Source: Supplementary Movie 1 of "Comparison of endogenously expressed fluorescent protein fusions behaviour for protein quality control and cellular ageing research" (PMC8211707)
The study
The authors tag the protein disaggregase Hsp104 in budding yeast (Saccharomyces cerevisiae, BY4741 background) at its own genomic locus with one of four fluorescent proteins (GFP, mGFP, mNeonGreen or mScarlet-I), and compare how the tagged proteins behave and function.

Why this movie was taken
It accompanies counts of heat-induced foci made in fixed cells, and follows foci in the same living mother (larger) and daughter (smaller) cells. The cells express Hsp104-mScarlet-I (red); Hsp104 binds misfolded or damaged protein aggregates, which can be seen as fluorescent foci. Cells were heat-shocked at 42 °C for 30 min, placed on an agarose pad with growth medium and filmed during recovery at 30 °C. Single red channel, one panel; 11 Z-planes were taken per time point (how they were combined for the movie is not stated). One frame every 5 min, 0 to 90 min of recovery. Images were corrected for bleaching and drift, and brightness/contrast was enhanced. Scale bar 2 µm.

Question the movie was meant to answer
What happens to the Hsp104-mScarlet-I foci in mother and daughter cells during recovery from heat stress, in number, brightness and position?

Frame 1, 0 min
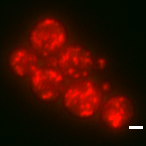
These budding yeast cells have just come out of 30 min at 42 °C, with misfolded protein gathered at many sites and Hsp104 bound to it. Hsp104 is a hexameric ATPase that, in other work, is recruited by Hsp70 and Hsp40 and threads single polypeptides out of aggregates through its central pore so that they can refold (PMC5440654). Heat also raises its expression. Because mScarlet-I is fused to Hsp104 itself, a focus reports where the disaggregase has concentrated, not the damaged protein directly.

Every large cell holds numerous foci, some discrete and others merged into patches, over a dimmer cytoplasmic pool of Hsp104 that is probably unbound or on aggregates too small to resolve. Many patches lie toward the cell periphery, perhaps because the vacuole and nucleus occupy the interior; overlap in depth may also fuse separate foci. The load varies: the cell at the end of the cluster has one dominant mass, while its neighbours have scattered ones. Two small bodies beside larger cells on the outer side of the cluster, probably buds, each contain a focus, and a third, fainter small body enclosed between the larger cells holds a weak one, so aggregates do not seem confined to mothers.

Recovery at 30 °C now tests whether foci dissolve, coalesce or move, and whether mothers and daughters differ.

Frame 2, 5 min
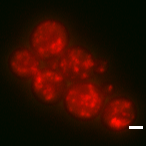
The aggregates are mobile and rearrange within the first 5 min, so individual foci in the mothers cannot be matched across the interval. The largest cell at the far end of the cluster changes most: Hsp104 patches around much of its periphery give way to a smoother cytoplasmic signal, leaving a main cluster on the side facing its neighbour. Aggregates could have coalesced there, or some may have dissolved and released Hsp104. Patches elsewhere are also less intense, but one interval of bleach-corrected images, with possible focus changes, cannot establish clearance.

Response differs between cells. The end cell keeps its dominant mass near the cortex, perhaps because a large, dense deposit offers less surface to the disaggregase, while its other foci now stand out separately. Both probable buds still contain a focus. In one, it has shifted by roughly half a micrometre or more inside a faintly visible bud, so it is not rigidly anchored; neither bud has visibly lost its focus to a mother.

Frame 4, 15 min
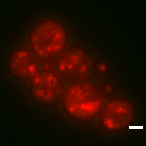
The aggregates in several mothers are now consolidating into fewer, larger deposits. The cell beside the end cell shows this best: its many small Hsp104 foci become a few bright clusters by 10 min, then by 15 min a dominant elongated mass reaching toward the cortex, plus one separate focus. Because Hsp104 signal grows there as scattered foci decline, coalescence probably contributes alongside dissolution. In other work, small heat-induced aggregates merge this way, aided by the small heat shock protein Hsp42. The mass's straight edge may follow the vacuole, or movement during the Z-stack.

Clustering is not one-way. The largest cell's main cluster, still compact at 10 min, is now several separate foci, so the earlier suggestion of coalescence there may have been only loose grouping. The end cell keeps its cortical deposit and gathers a second cluster.

The probable buds diverge: one retains a bright, mobile focus, while the other's dims progressively, suggesting disaggregation, though loss of focus could also explain it.

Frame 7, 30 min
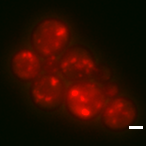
The mothers keep reorganising their aggregates, with different outcomes. In the cell beside the end cell, the elongated mass breaks up by 20 min and is replaced by compact, rounded, very bright Hsp104 foci. The largest cell's many small foci thin out to one dominant peripheral patch and a few weak ones. Fewer but brighter foci fit coalescence, with dissolution probably removing some of the rest.

The end cell does the reverse: its cortical deposit loosens by 20 min and becomes scattered small foci, which weakens my idea that its density protected it. It may have been a loose cluster, partly dissolved by Hsp104. In two other mothers, foci curve around a dim interior, perhaps a vacuole confining them.

Small cells carry aggregates too. The bright focus in the outer bud gives way by 20 min to two or three weaker spots. At 25 min the strongest, of similar strength, lies nearly 1 µm closer to the neighbour, between the two cells, and at 30 min it is gone, while a faint spot stays near the bud's outer edge. Splitting and partial dissolution fit, but passage of some material to the mother cannot be excluded. The other outer bud shows mostly diffuse Hsp104. The small body enclosed by the larger cells holds up to three small foci, so it too was stressed and loaded.

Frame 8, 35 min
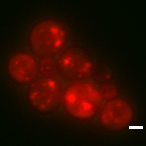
Coalescence now leads in several mothers, while two others lose distinct foci. In the cell beside the end cell, three bright Hsp104 foci become two: one persists, and the inner and lower ones are replaced by a single irregular deposit between their former positions, as expected if they met and had not yet rounded up. The neighbouring mother's arc of foci gathers into a bright cluster on one side and a looser one on the other. The largest cell now has two strong foci, the second where Hsp104 was weak before.

The end cell's foci fade into a more even cytoplasmic signal, and the outermost cell's bright pair gives way to small spots, suggesting dissolution or dispersal, though focus changes could contribute.

The weak spot at the outer side of the faint bud brightens in nearly the same place, so some aggregate has stayed in the bud and it did not lose everything to its mother. The other outer bud stays mostly diffuse and now appears about 2 µm across, against little more than 1 µm before, suggesting that growth has resumed. The enclosed small cell keeps several weak foci.

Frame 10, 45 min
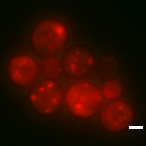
Aggregates are now being cleared as well as merged, and the small cells are among the first to lose distinct foci. In the largest cell, the two strong Hsp104 foci come together as a stacked pair by 40 min and form one deposit by 45 min, the clearest coalescence so far. The cell beside the end cell differs: its large foci draw closer, then only one smaller focus and a weak peripheral spot remain in a bright cytoplasm. Merging alone should have left a bigger deposit, so Hsp104 has probably dissolved much of this material and returned to the soluble pool, although defocus could exaggerate the loss. Another mother's dominant focus stretches and gives way to separate, compact ones.

The faint bud's focus is replaced at 40 min by a row of weak spots along its outer cortex, which are hardly visible at 45 min; this suggests dispersal and dissolution inside the bud. Its neighbour does gain a strong focus on the side facing the bud at 40 min, but that cell already had a large cluster there, which makes gathering of its own aggregates the simpler reading. The focus dims by 45 min. The enclosed small cell also goes from one distinct focus at 40 min to diffuse Hsp104, and all three small cells now measure roughly 2.5 µm, so growth goes on while the mothers still hold foci.

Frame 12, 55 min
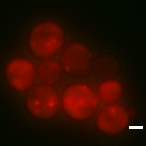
Clearance now outpaces clustering across the mothers. In the mother next to the faint bud, scattered Hsp104 foci give way by 50 min to one bright double deposit plus a peripheral spot, but by 55 min only a small focus and weak traces remain. This suggests that merging does not protect aggregates from rapid disaggregation. The largest cell's deposit becomes more compact, then is replaced by weaker foci elsewhere; fragmentation and dissolution are likely, though movement in depth could contribute. The cell beside the end cell loses its main focus over two steps, leaving mostly diffuse Hsp104, while another mother goes from five foci to two strong ones and a weak patch.

The end cell appears to start a bud, hinted at 50 min and clearer by 55 min, with no bright focus inside; its remaining focus lies away from that site. The small cell beside it and the one enclosed by the larger cells grow to about 3 µm and stay mostly diffuse. At 55 min a weak spot lies at the faint bud's inner edge. It may be a remnant in the bud, but the neighbouring mother's peripheral spot faced the bud at 50 min, so material near a shared neck is also possible.

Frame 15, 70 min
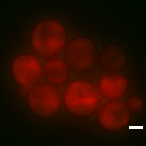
Clearance of visible aggregates is now nearly complete, probably through Hsp104-driven disaggregation. In the mother that had two strong foci, one bright focus is left at 60 min and none at 65 min, so even a prominent deposit disappears within about 5 min. The largest cell's foci fade over two steps. The mother next to the faint bud keeps one small peripheral focus at 60 min, then loses it, and the faint bud's weak spot is also gone. The end cell clears last, with a focus still visible at 65 min. Some defocus may exaggerate this loss.

Hsp104 remains throughout the cytoplasm, as expected if it is released rather than destroyed. The broad band in the cell beside the end cell is probably cytoplasm squeezed between vacuoles, though a diffuse deposit is possible.

Growth continues alongside clearance: the end cell's bud reaches about 2 µm and another cell, at the opposite side, starts one. Both contain diffuse Hsp104 without foci, giving no sign that aggregates were passed into them.

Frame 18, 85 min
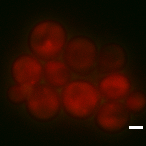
Recovery has moved from clearing aggregates to growing daughters. The end cell's bud enlarges from about 2 to about 2.5 µm in its long axis, although it touches the image edge at 75 and 80 min, and the bud at the opposite side swells to a similar size. Both carry diffuse Hsp104 and no distinct foci, so the disaggregase is reaching them without visible aggregates.

In the mothers, Hsp104 mostly follows the cytoplasm around dim, shifting regions, probably vacuoles. The broad band in the cell beside the end cell disperses by 75 min and the signal becomes more even, which suits cytoplasm between vacuoles, though a loose deposit dissolving remains possible.

Clearance may be less complete than I suggested. In the largest cell, a diffuse bright zone narrows by 85 min into a compact patch beside the dim region, either cytoplasm pinched there or Hsp104 regathering on residual damage. A small spot near the junction between the opposite bud and its probable mother is faint at 80 min and clearer at 85 min; it lies outside the bud's main body, but its side of the neck is unresolved.

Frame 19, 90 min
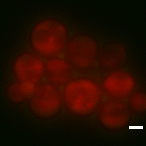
The cells end the 90 min with their Hsp104 mostly back in the cytoplasm. In the largest cell, the compact patch beside the dim region weakens to a short streak, so it was probably pinched cytoplasm or a loose, short-lived Hsp104 cluster rather than a stable deposit. The spot near the opposite bud's junction is no longer distinct, which leaves its origin unresolved. Elsewhere, signal redistributes around dim, shifting regions that are probably vacuoles. Two mothers still show weak small spots, so clearance is extensive but perhaps incomplete.

Both buds keep diffuse Hsp104 without a distinct focus; the end cell's bud now meets the image edge, so its growth cannot be judged. A rounded area beside the opposite bud stands out more, either another small bud or overlapping cells.

Over the whole recovery, many foci became fewer and sometimes brighter, then faded. This fits coalescence followed by disaggregation, with little evidence for transfer between mothers and daughters.

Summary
After 30 min at 42 °C, these cells held Hsp104 at many sites, in mothers and in all three small cells. Hsp104 is known from other work to pull polypeptides out of aggregates with Hsp70 and Hsp40 (PMC5440654). From 5 to 35 min the foci moved, and in several mothers they became fewer and more compact, though some clusters loosened again. The clearest merger was in the largest cell, where two foci paired at 40 min and formed one deposit at 45 min. From 45 to 65 min loss outpaced merging: even strong deposits disappeared within 5–10 min, and by 70 min almost no distinct foci remained, while Hsp104 stayed in the cytoplasm around dim regions, probably vacuoles. This fits coalescence followed by disaggregation and release of Hsp104, and the timing agrees with a mean clearance of about 71 min reported for young cells after acute heat shock (PMC4635334). Growth overlapped with clearance: the small cells enlarged from about 1–2 µm to about 2.5 µm by 45 min and 3–4 µm by 90 min, and new buds appeared from about 50–55 min in the end cell and by 70 min at the opposite side. At 90 min a few weak spots remained.

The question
Partly answered. Number falls clearly: resolvable strong foci per large cell go from about seven (0 min) to five (15 min), about three (45 min) and none to two (70–90 min); early values are minimum counts because patches overlap. Some foci brighten as others vanish, then fade; with enhanced, bleach-corrected images this is only qualitative. Foci move within cells, often along the periphery. All three small cells carried a focus at 0 min. One outer bud was mostly diffuse by 20–30 min, the enclosed small cell kept small foci until 40 min, and the faint outer bud kept weak spots, with a last one at its inner edge at 55 min. Later buds showed no distinct focus. I saw no convincing mother–daughter transfer. Two moments beside the faint bud, a spot between the cells at 25 min and a strong focus on the mother's bud-facing side at 40 min, leave it open, and 5-min intervals, defocus, few cells and uncertain kinship cannot exclude it.

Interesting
1. Growth seems to resume before visible clearance. One outer bud was clearly enlarging by 35 min, all three small cells measured about 2.5 µm by 45 min while mothers still held foci, and the end cell budded with a focus remaining. Growth may not require full clearance. Fairly sure of the timing, unsure of the cause. Test: track bud volume, foci and a translation reporter, with Hsp104 inhibited by low guanidine, which blocks its dissolving activity in other work (PMC7568574).

2. Diffuse Hsp104 differs between cells, and likely relatives look alike: the faint bud and its neighbouring mother are both dim, while the other outer bud and the cell beside the end cell are both bright. Expression level may be shared within a lineage. Low confidence, since kinship and depth are uncertain. Test: bud-neck marker, a second constitutive reporter, pedigree tracking.

3. Prominent deposits vanish abruptly and at different times in different cells. This could be rapid disaggregation, or Hsp104 leaving aggregates that persist. Moderately sure of the loss, not of the mechanism. Test: co-image a tagged misfolded substrate every 30 s through full depth, including an ATPase-mutant Hsp104.

